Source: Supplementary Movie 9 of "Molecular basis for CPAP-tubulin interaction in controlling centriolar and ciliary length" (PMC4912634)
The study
The authors examine how CPAP binds tubulin through its PN2-3 domain, using structural work, purified proteins, human cells and flies, and ask what this binding means for microtubule-based structures.

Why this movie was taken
It belongs to a set of cell-free microtubule polymerization assays comparing buffer alone with wild-type or mutant PN2-3EX. This one has wild-type PN2-3EX, a longer piece of human CPAP (amino acids 121-1060) with tubulin-binding, microtubule-binding and dimerization motifs. The text gives 1 µM PN2-3EX with 15 µM GTP-tubulin (purified pig or cow brain tubulin). TIRF microscopy, single panel, recorded within 5 min after adding the protein; 150 frames, frame interval not stated. The red filaments are presumably labelled microtubules. GFP-tagged fly EB1 was used to trace growing plus ends, presumably the green channel. The yellow arrowhead is not explained. Scale bar 10 µm.

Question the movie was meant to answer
In the presence of wild-type PN2-3EX, do microtubule ends change over time, and if so how and how fast?

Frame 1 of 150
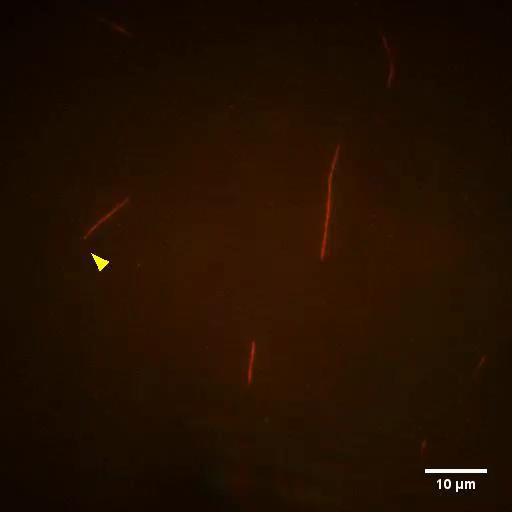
This is a stripped-down microtubule system, with purified brain tubulin, GTP, fly EB1-GFP and the CPAP fragment PN2-3EX but no cell or centriole. GTP-tubulin dimers add to filament ends, and the GTP is hydrolysed after incorporation. From other work, the plus end grows faster, EB1 tracks its young, GTP-like lattice, and loss of that cap triggers rapid shortening. PN2-3EX could act in opposing ways: its tubulin-binding part could hold dimers back or cover the plus-end tip, while its microtubule-binding and dimerization motifs could keep it on the lattice near the end. The experiment asks which effect governs the ends, and at what speed.

At the start, tubulin has already assembled into a sparse set of separate microtubules. The longest is about 19 µm, the one near the arrowhead about 9 µm and another about 7 µm, with a few fainter or shorter pieces around them. They are straight or gently bent, as expected of stiff polymers; the fainter ones may lie partly above the thin TIRF layer. The arrowed filament's last 0.5 to 1 µm beside the arrowhead is dimmer than its body and carries a weak spot, probably EB1-GFP. That would suit young polymer on an older, more heavily labelled filament, but one frame cannot separate growing, paused and shrinking ends.

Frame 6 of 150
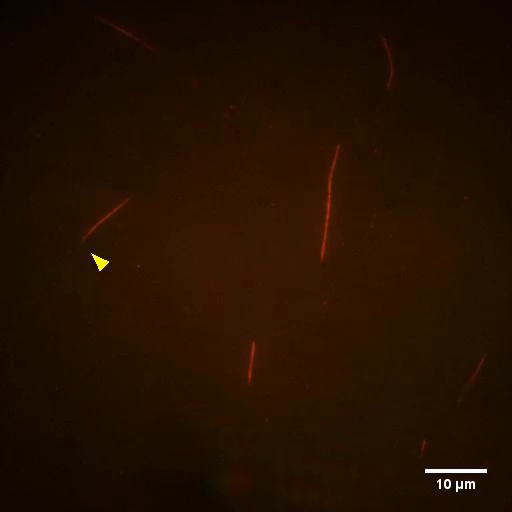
The arrowed microtubule is probably adding tubulin slowly at its marked end, which reaches about 0.3 µm further and still carries a faint spot, probably EB1-GFP. The step is close to what I can resolve. The longest filament and the short one below it keep their lengths to within a few tenths of a micrometre, so their ends are either paused or growing too slowly to show over so few frames; the time per frame is unknown.

Two faint filaments behave differently. The one near the right edge shows about 6 µm more, much of it already by the second frame, and the upper-left one about 5 µm more, mostly later. Because the newly visible parts are dim and fade outward, I think existing polymer is probably settling into the TIRF layer; rapid assembly is not excluded. No filament shortens abruptly.

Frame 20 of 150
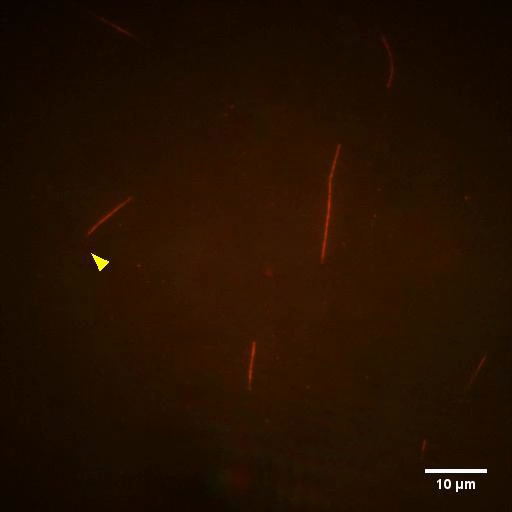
The microtubules show dynamic instability: one end grows and then switches abruptly to shortening while another begins a steady growth run. The arrowed filament's marked end first advances another 0.2 µm or so with an EB1-GFP spot on it at frames 8 to 12. The spot then fades, the tip holds until about frame 17, and roughly 0.8 µm of polymer goes by frame 20 while the far end stays put, so sliding does not explain it. At 0.2 to 0.3 µm per frame this is several times faster than the growth, as expected when a GTP-like cap is lost; it is a catastrophe, though a short one so far.

The short central microtubule extends about 0.5 µm at its lower end with an EB1-GFP spot moving on the tip from about frame 10, clearest at frames 17 to 19. A spot that advances with the tip marks a growing, probably plus, end. The longest filament gains about 0.3 µm at its lower end, most of it by frame 8, without a lasting spot.

The two faint filaments lengthen and shorten back and forth, supporting movement in and out of the TIRF layer rather than rapid assembly.

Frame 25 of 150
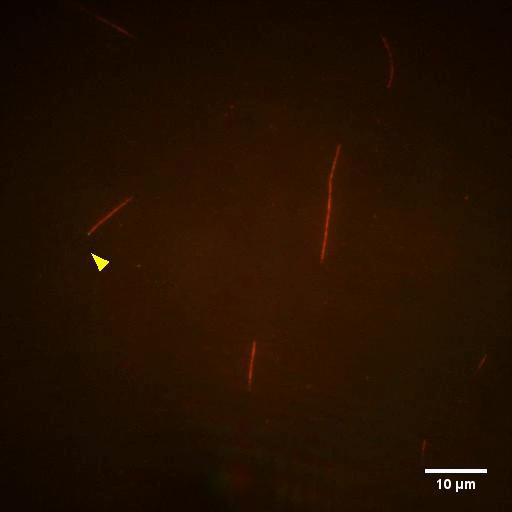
The arrowed microtubule's shortening halts and its marked end is rebuilding a cap of young, GTP-like lattice. The tip loses a last 0.3 to 0.4 µm by about frame 22, then holds where the bright body of the filament begins, and a spot, probably EB1-GFP, appears on it at frames 24 and 25. The dim outer segment is what has gone, so the catastrophe removed recent polymer and stopped at older, brighter lattice. That stop could reflect a stabilised seed, of the kind used in similar assays (PMC11756378), or protection by PN2-3EX. No net regrowth is measurable yet.

The short central microtubule keeps growing at its lower tip, by about 0.2 µm, with a faint EB1-GFP spot still riding on it. The longest holds its length. The dim filament near the right edge loses its faint lower part, mostly at the last frame, probably by lifting out of the TIRF layer, as its earlier fluctuations suggest.

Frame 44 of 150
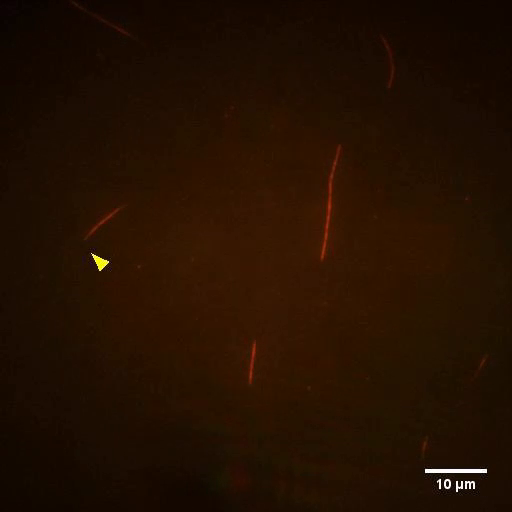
The arrowed microtubule regrows steadily at its marked end, which advances about 0.8 to 1 µm at roughly 0.05 to 0.07 µm per frame behind an EB1-GFP spot. The spot is clear at frames 25 to 30, 35 to 36 and 40 to 43 and moves outward with the tip, so this is a growing end, almost certainly the plus end, regrowing from where its earlier catastrophe stopped.

The short central microtubule does the opposite. Its lower tip, with EB1-GFP on it until about frame 31, reaches some 1.2 µm beyond its start, holds without a distinct spot, and then loses about 0.9 µm between frames 43 and 44, back to its bright body. Loss of the cap followed by rapid shortening explains this best. The longest filament's lower tip gives up its 0.3 µm gain around frames 28 to 30.

Two changes are probably movement rather than assembly. From frame 26 a far stretch of the upper-left filament, about 5 µm long, comes into view at once and stays, as if a loose part had landed on the glass. At frame 44 the arrowed filament's far end dims abruptly over about 2 µm as it bends, probably by coming loose. The small faint filament near the lower right edge also extends its upper tip slightly with a faint EB1-GFP spot.

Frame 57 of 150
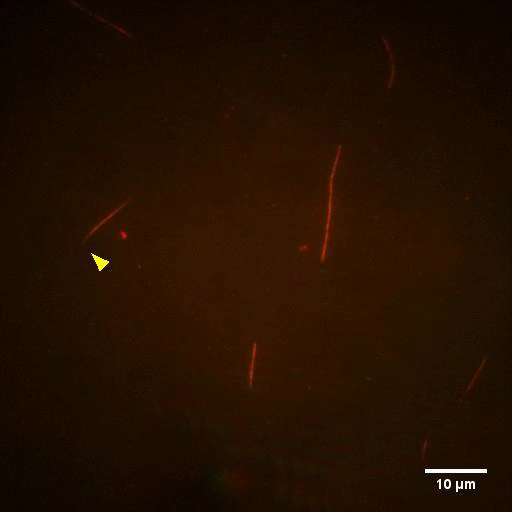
The arrowed microtubule continues to grow at its marked end, whose EB1-GFP spot moves another 0.5 µm outward between frames 45 and 57. The outermost polymer is dim, so the spot shows the advancing tip better than the tubulin does; the tip may be tapered or rising slightly from the surface. The same spot has now followed this end for about 30 frames, which identifies it as a plus end with a lasting young cap.

The filament's far end supports the lifting explanation: its roughly 2 µm of lost length is visible by frame 46 to 47, mostly gone at 48 and back by 53 to 57. Polymer that returns this quickly and reversibly was probably moving through the TIRF layer, not depolymerizing. The dim right-edge filament likewise regains several micrometres, mostly late.

The short central microtubule starts again at its lower tip, gaining about 0.3 µm with an EB1-GFP spot there at about frames 48 to 55, so its shortening was followed by regrowth from the bright body. The longest stays constant within error. Growth does continue with PN2-3EX present; only comparison with buffer could show whether it is slowed.

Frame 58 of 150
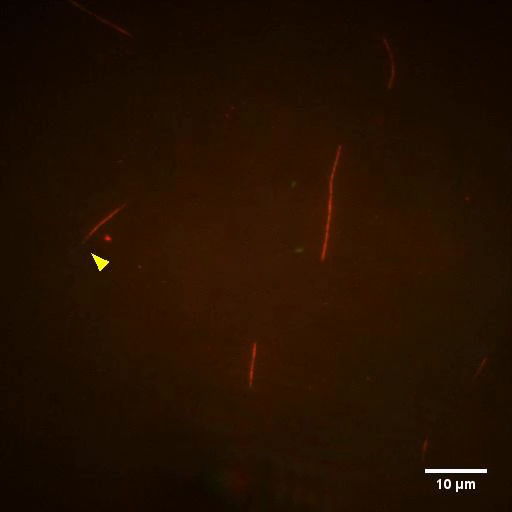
Over this single frame step, the surface-held microtubules show no resolvable net gain or loss of tubulin, as expected where ends grow less than 0.1 µm per frame. The longest and the short central filaments keep both ends in place. The arrowed filament's marked end stays within error and keeps its faint EB1-GFP spot at the dim tip, so its young cap is still present.

The arrowed filament's far end loses roughly 1 µm of visible length, and the dim right-edge filament loses about 4 µm of its lower part. Both had only recently regained these faint stretches, so loose polymer is probably swinging out of the TIRF layer again. A one-frame change cannot exclude depolymerization.

Two signals in the presumed EB1-GFP channel appear away from any visible filament. They could be drifting aggregates or briefly surface-bound protein. Isolated spots like these show that one spot on a tip in one frame is weak evidence; the arrowed tip's spot is convincing because it persists and moves with the end.

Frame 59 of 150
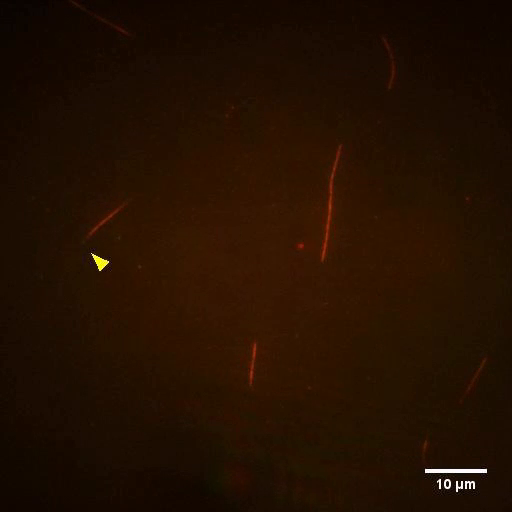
The microtubules gain no resolvable polymer at any surface-held end over this step, but the loose stretches that vanished one frame ago return, so their loss was not depolymerization. The dim right-edge filament regains about 4 µm of its lower part, and the arrowed filament's far end about 1 µm. Thermal swinging of unanchored polymer through the TIRF layer explains such a quick reversal along the same path better than disassembly and regrowth. The longest and short central filaments stay constant within error, and the arrowed filament's marked end keeps its faint EB1-GFP spot, consistent with a young cap on a slowly growing plus end.

Both isolated EB1-channel signals disappear, and a tubulin-channel spot now sits close to where one of them was, near the longest filament's lower end but not on it. The bright tubulin spot beside the arrowed filament is gone too. These are probably passing aggregates, perhaps carrying both labels, rather than new microtubule seeds.

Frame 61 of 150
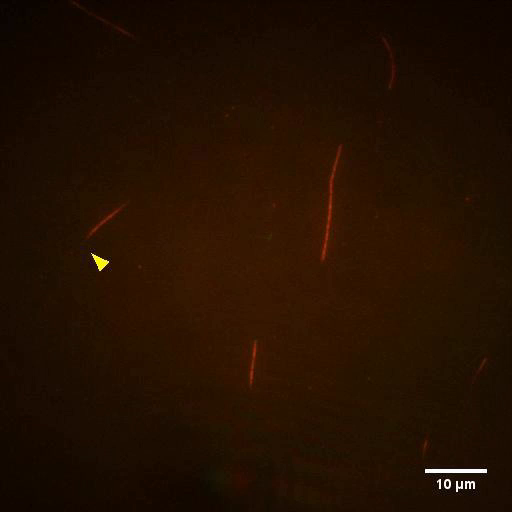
The arrowed microtubule's plus end still carries a faint EB1-GFP spot at its dim tip, which lies beyond the last clearly visible tubulin, so slow growth is probably continuing there even though no gain can be measured over two frames. The longest and short central filaments keep both ends in place, and no end starts rapid shortening.

The dim right-edge filament again loses about 4 µm of visible lower length, mostly by frame 60. By frame 61 its remaining faint part curves downward instead of following the earlier straight path. A loose, bending polymer leaving the TIRF layer explains this better than depolymerization, which would shorten the filament along its existing axis.

The tubulin-channel spot near the longest filament disappears from there, a similar one appears about 12 µm away in frame 60, and neither remains at frame 61. If it is one particle, it is diffusing freely, which supports a passing aggregate rather than a microtubule seed.

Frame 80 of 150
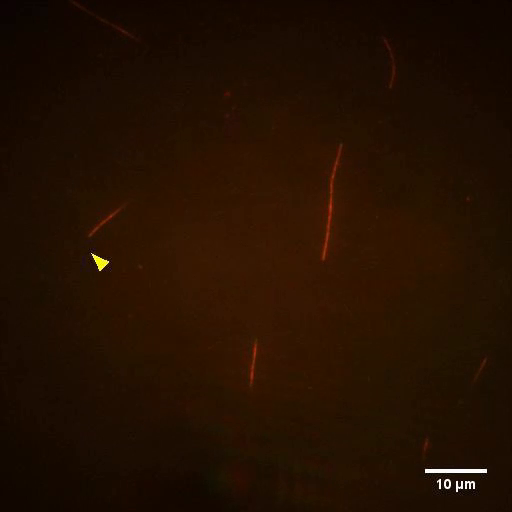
The arrowed microtubule's plus end goes from growth through catastrophe to a restart in these 19 frames. A faint EB1-GFP spot travels outward on its dim tip until about frame 69, reaching some 2 µm beyond the bright body, and then fades. The dim outermost polymer is gone by about frame 71 and the rest of the extension by about frame 75, so almost 2 µm is lost, back to the same place where the earlier shortening stopped. A new EB1-GFP spot lights up there at frames 76 to 78 as a cap reforms, and the tip begins to edge out again. Stopping twice at the same boundary points to a lasting difference in the lattice, probably a stabilised seed, rather than to chance protection by PN2-3EX.

The small faint filament near the lower right edge also loses its dim upper extension, about 1 µm, between about frames 62 and 69. The longest filament keeps both ends to within about 0.3 µm, with a brief EB1-GFP spot at its upper tip near frames 78 and 79.

The arrowed filament's far end loses about 1 µm of visible length at frame 77 and partly regains it by 80, while the right-edge filament alternately lengthens and shortens, as expected of loose polymer leaving and re-entering the TIRF layer. A speck near the arrowhead stays fixed but does not elongate, so it is not acting as a nucleus here.

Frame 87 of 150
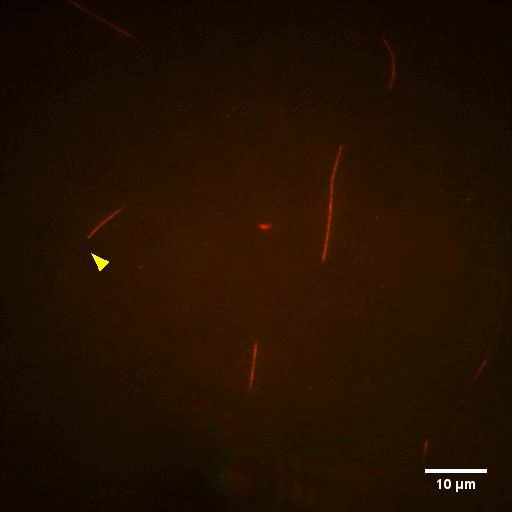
The arrowed microtubule hesitates after its restart: the marked end sits a few tenths of a micrometre beyond the bright body without clear net growth, and an EB1-GFP spot returns on it at frames 86 and 87. The young cap is therefore renewed intermittently, and such a stuttering end is about as likely to fall back as to grow on. PN2-3EX covering the tip for short spells would fit, but so would ordinary fluctuation. The short central filament and the longest filament change no more than about 0.3 µm at their ends.

The arrowed filament's far end loses about 1 µm of visible length at frame 81, regains it, reaches furthest around frame 86 and fades back by 87, again as expected of a loose end swinging through the TIRF layer.

A presumed EB1-GFP spot lies beside the upper part of the longest filament only at frame 82, away from either tip, so it is not a comet. A bright, elongated tubulin-channel object, about 2 µm long, appears only at frame 87; it is probably a drifting aggregate, although a short microtubule fragment landing is possible.

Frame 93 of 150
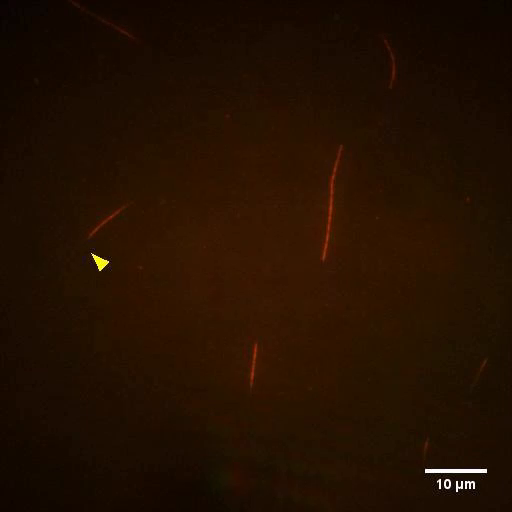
The longest microtubule prepares to grow at its upper tip, where an EB1-GFP spot appears at frames 91 to 93, brightest at 92, before any clear advance of the tip. A cap of young, GTP-like lattice forming on a resting end would look like this. The small faint filament near the lower right edge also starts a growth run, with EB1-GFP on its upper tip from about frame 90.

The arrowed filament's marked end keeps a short extension of a few tenths of a micrometre beyond its bright body, and the short central filament shows no clear change at its bright body.

The arrowed filament's far end shows perhaps 0.7 µm more faint polymer from about frame 91. This is within its earlier swings, so a loose end settling into the TIRF layer is likelier than growth. The right-edge filament dims and shortens around frame 90, then returns, as before. The elongated tubulin-channel object is gone by frame 88, which favours a passing aggregate over a microtubule fragment attaching to the surface.

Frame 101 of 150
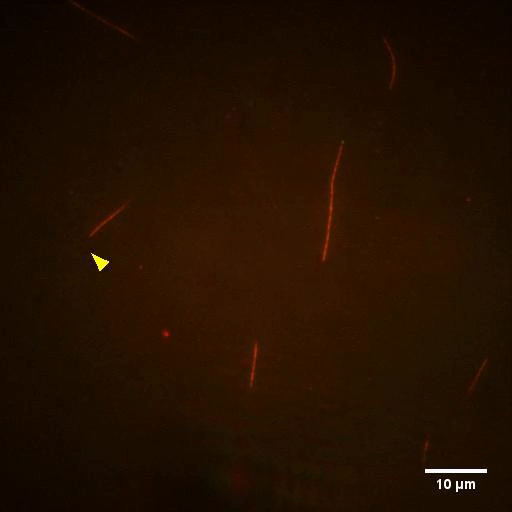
The longest microtubule leaves its pause and adds tubulin at its upper end. That tip advances about 0.6 µm in eight frames, roughly 0.08 µm per frame, while the lower end stays fixed, so neither sliding nor a field shift explains the gain. An EB1-GFP spot rides on the advancing tip from about frame 95 and is clear now, so this is a growing end with a young, GTP-like cap and probably the plus end. The spot at this tip around frame 92 was an early sign of it, and the lower end's small early gain was probably slow minus-end growth.

Growth here does not protect other ends. The arrowed filament's marked end loses about 0.6 µm between frames 96 and 99, back once more to its bright body, and no EB1-GFP marks it meanwhile. The small faint filament near the lower right edge extends its upper tip by a similar amount, with EB1-GFP on it until about frame 98. Each end thus grows and shortens on its own schedule, and PN2-3EX does not block assembly permanently.

The short central microtubule's bright body is unchanged. The right-edge filament dims and returns, and bright tubulin spots appear briefly in different places, probably drifting aggregates.

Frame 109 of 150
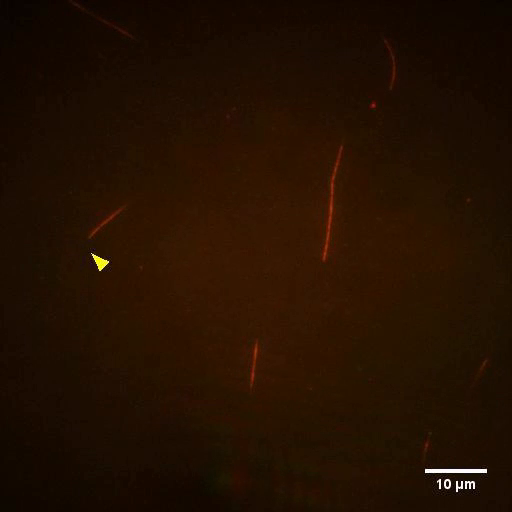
The longest microtubule loses most of the polymer it had just added at its upper end. The tip still creeps outward to about frame 105 as its EB1-GFP spot fades, then drops about 0.5 µm in a single frame to 106 and settles near its starting place, while the lower end is fixed. Cap loss followed by a rapid, short catastrophe fits this well, although the thin tip lifting out of the TIRF layer could look similar. Because loss again ends near where growth began, older and more stable lattice probably stops it; protection by PN2-3EX is possible but not needed to explain the stop.

The arrowed filament's marked end starts another small growth step: an EB1-GFP spot sits on it at frames 105 to 108 and moves out with the tip by about 0.3 µm. This repeats what the same end did after its previous shortenings.

The arrowed filament's far end and the right-edge filament fade again, as loose polymer has before. The short central filament's faint lower extension, present without a distinct EB1-GFP spot, shortens late in the interval.

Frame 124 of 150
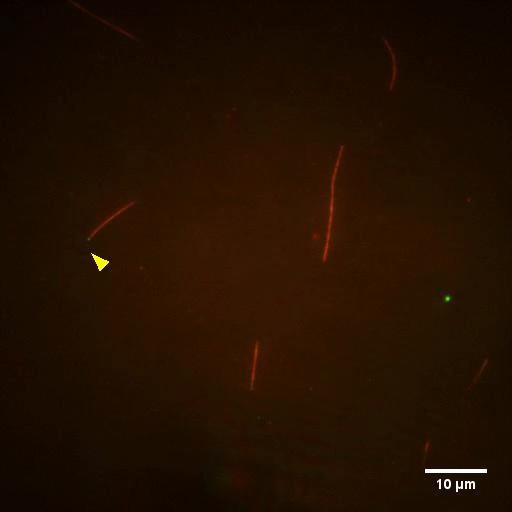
The arrowed microtubule falls back once more and then begins a sustained growth run. Its marked end loses about 0.5 µm between frames 110 and 114, returning to the bright body. From about frame 117 an EB1-GFP spot stays on the tip in nearly every frame, bright by frame 120, and the tip advances about 0.4 to 0.5 µm with it by now. Spot and tip moving together make this a plus end with a young, GTP-like cap. The filament's far end returns to view by about frame 114 and stays visible, consistent with loose polymer settling onto the surface.

The short central microtubule also restarts at its lower tip: its faint extension is gone by about frame 110, and EB1-GFP reappears there at frames 119 and 120 as the tip extends again. The small faint filament near the lower right edge grows on to about frame 117, some 2 µm beyond its bright part, and then begins to lose the dim outer end, by shrinkage or lifting. The longest microtubule does not regrow its upper tip.

The bright isolated EB1-channel spot appears only now and is probably an aggregate.

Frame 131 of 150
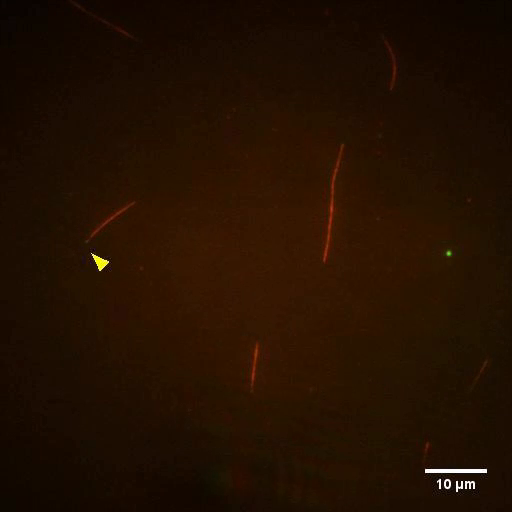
The arrowed microtubule keeps growing at its marked end, which moves about 0.5 µm further out at roughly 0.07 µm per frame while the far end stays fixed, so sliding does not explain the gain. The EB1-GFP spot stays on the tip throughout, so a young, GTP-like cap is maintained for the whole run, and this end is the plus end.

The short central microtubule grows at its lower tip at a similar pace, with an EB1-GFP spot moving out with it from frame 124 to 129, brightest at 127. This is the third time this end has grown behind a spot, so it is probably that filament's plus end. The longest microtubule shows EB1-GFP at its upper tip at frames 128 and 129, which may herald another growth run there. The small faint filament near the lower right edge loses the rest of its dim upper extension by about frame 131.

The isolated EB1-channel object disappears and reappears about 7 µm from where it first appeared, supporting a drifting aggregate.

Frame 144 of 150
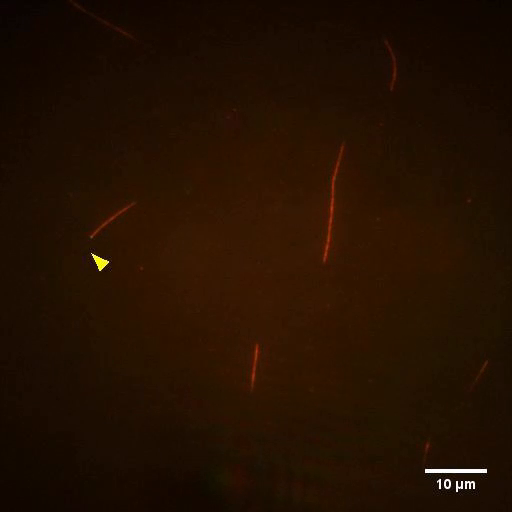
The arrowed microtubule ends its growth run in another catastrophe. The tip edges out a little further to about frame 136 after its EB1-GFP spot has faded, then loses about 1.1 µm in roughly three frames, by frame 139, while the far end remains fixed. Loss at 0.3 to 0.4 µm per frame is about five times faster than the growth before it, as expected once a cap is gone. It stops at the same boundary with the bright body as before, so it removed the recently added polymer rather than running into older lattice. An EB1-GFP spot sits on the shortened tip at frame 144, the sign of a new cap.

The longest microtubule grows at its upper tip meanwhile, gaining about 0.4 µm with the lower end fixed and a faint EB1-GFP spot on the tip around frame 137. The small faint filament near the lower right edge also restarts, with EB1-GFP moving out on its upper tip from about frame 131. The short central filament keeps a faint lower extension without a distinct spot. The isolated EB1-channel object is gone by frame 133, as expected of a drifting aggregate.

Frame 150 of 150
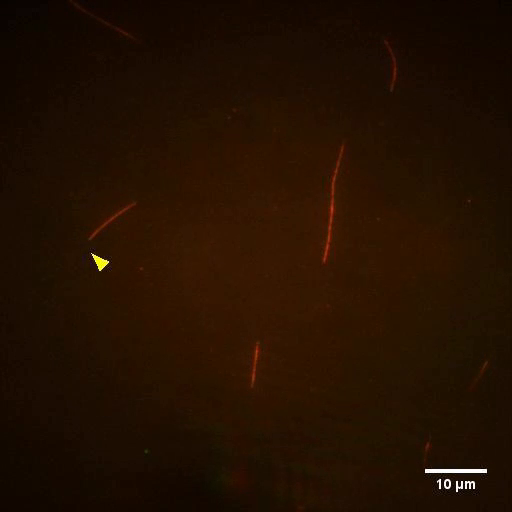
The arrowed microtubule regrows at its marked end, which moves about 0.4 to 0.5 µm outward at roughly 0.07 µm per frame while the far end stays fixed. A clear EB1-GFP spot stays on the tip in every frame, so this plus end is again growing under a young, GTP-like cap. The longest microtubule's upper tip extends about another 0.3 µm, also with EB1-GFP on it.

The short central microtubule loses most of its faint lower extension by about frame 147. A weak EB1-channel spot marks its upper tip at the last frame, but this end has not grown resolvably, so the lower end, which has grown repeatedly behind a spot, remains the better candidate for its plus end.

Over the whole movie, plus ends grow slowly, lose their EB1-GFP, shorten abruptly by about 0.5 to 2 µm to the bright body of the filament, and start again. This is dynamic instability continuing with PN2-3EX present; whether the protein slows growth or delays catastrophe needs the buffer control.

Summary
In this purified system, tubulin dimers join and leave microtubule ends while PN2-3EX can bind dimers, tips or lattice. From other work, EB1 marks a young, GTP-like cap. Frame labels are the only times available. Lengths are corrected for a field drift of about 0.8 µm.

The surface-held microtubules show dynamic instability at one end each. The arrowed microtubule's marked end grows behind an EB1-GFP spot, stalls or loses the spot, and shortens abruptly to the place where its bright body begins. It shortens at about frames 17 to 22, 70 to 75, 96 to 99, 110 to 114 and 136 to 139, and is growing again at the end. The short central microtubule does the same at its lower tip, with growth at about frames 10 to 31, 48 to 55 and 119 to 129 and an abrupt loss at frame 44. The longest one does so at its upper tip: growth at frames 93 to 105, a drop at 106, then growth of about 1 µm from frame 128 on. A small faint filament shows similar cycles. Newly added polymer is dimmer than the bodies, roughly a third to a half as bright, so the bodies are probably stabilised seeds.

Opposite ends barely change; the longest one's lower end gains and loses about 0.3 µm before frame 30. Larger, reversible flickers, at the arrowed filament's far end (frames 44 to 113) and the right-edge filament, are probably loose polymer swinging through the TIRF layer.

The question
Yes, microtubule ends change over time with wild-type PN2-3EX. Plus ends typically grow at about 0.05 to 0.08 µm per frame, over runs of up to about 45 frames and 2 µm (arrowed end, frames 25 to 69). They shorten several times faster, about 0.3 µm per frame or more in the clearest cases (frames 17 to 21, 105 to 106 and 136 to 139), back to the bright body. Without a frame interval, these cannot be given in µm per minute.

The paper's buffer movie shows the same cycle, with EB1 spots moving at about 0.05 to 0.06 µm per frame and runs up to about 1.2 µm. If the frame intervals match, these two movies show no obvious slowing by wild-type PN2-3EX, and at most somewhat longer runs; few filaments were compared. In other reconstitutions, CPAP constructs slow plus-end growth about fourfold and suppress catastrophes (PMC11756378). This movie does not by itself show either effect, and catastrophes clearly still occur.

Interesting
1. Shortening repeatedly ends at one boundary, most clearly at the arrowed end. A stabilised seed explains this simply, without PN2-3EX halting loss on the lattice. My confidence is fairly high for the repeated boundary, moderate for the seed. Differently labelled seeds would settle it.

2. EB1-GFP fades before several abrupt losses (arrowed end, frames 12 to 17 and 131 to 136; short lower tip, 31 to 43; longest upper tip, 101 to 105). The tip seems to linger for several frames with little visible cap. PN2-3EX might hold such tips briefly, or the remaining cap may be too dim to see. My confidence is moderate for the order, low for the cause. Labelled PN2-3EX and the same timing measured in buffer would test it.

3. The arrowed run at frames 25 to 69 is longer than any I measured in buffer. Occasional PN2-3EX binding might delay catastrophe, or this may be chance. My confidence is low. Catastrophe frequency over many filaments, at known intervals and several PN2-3EX concentrations, would decide.

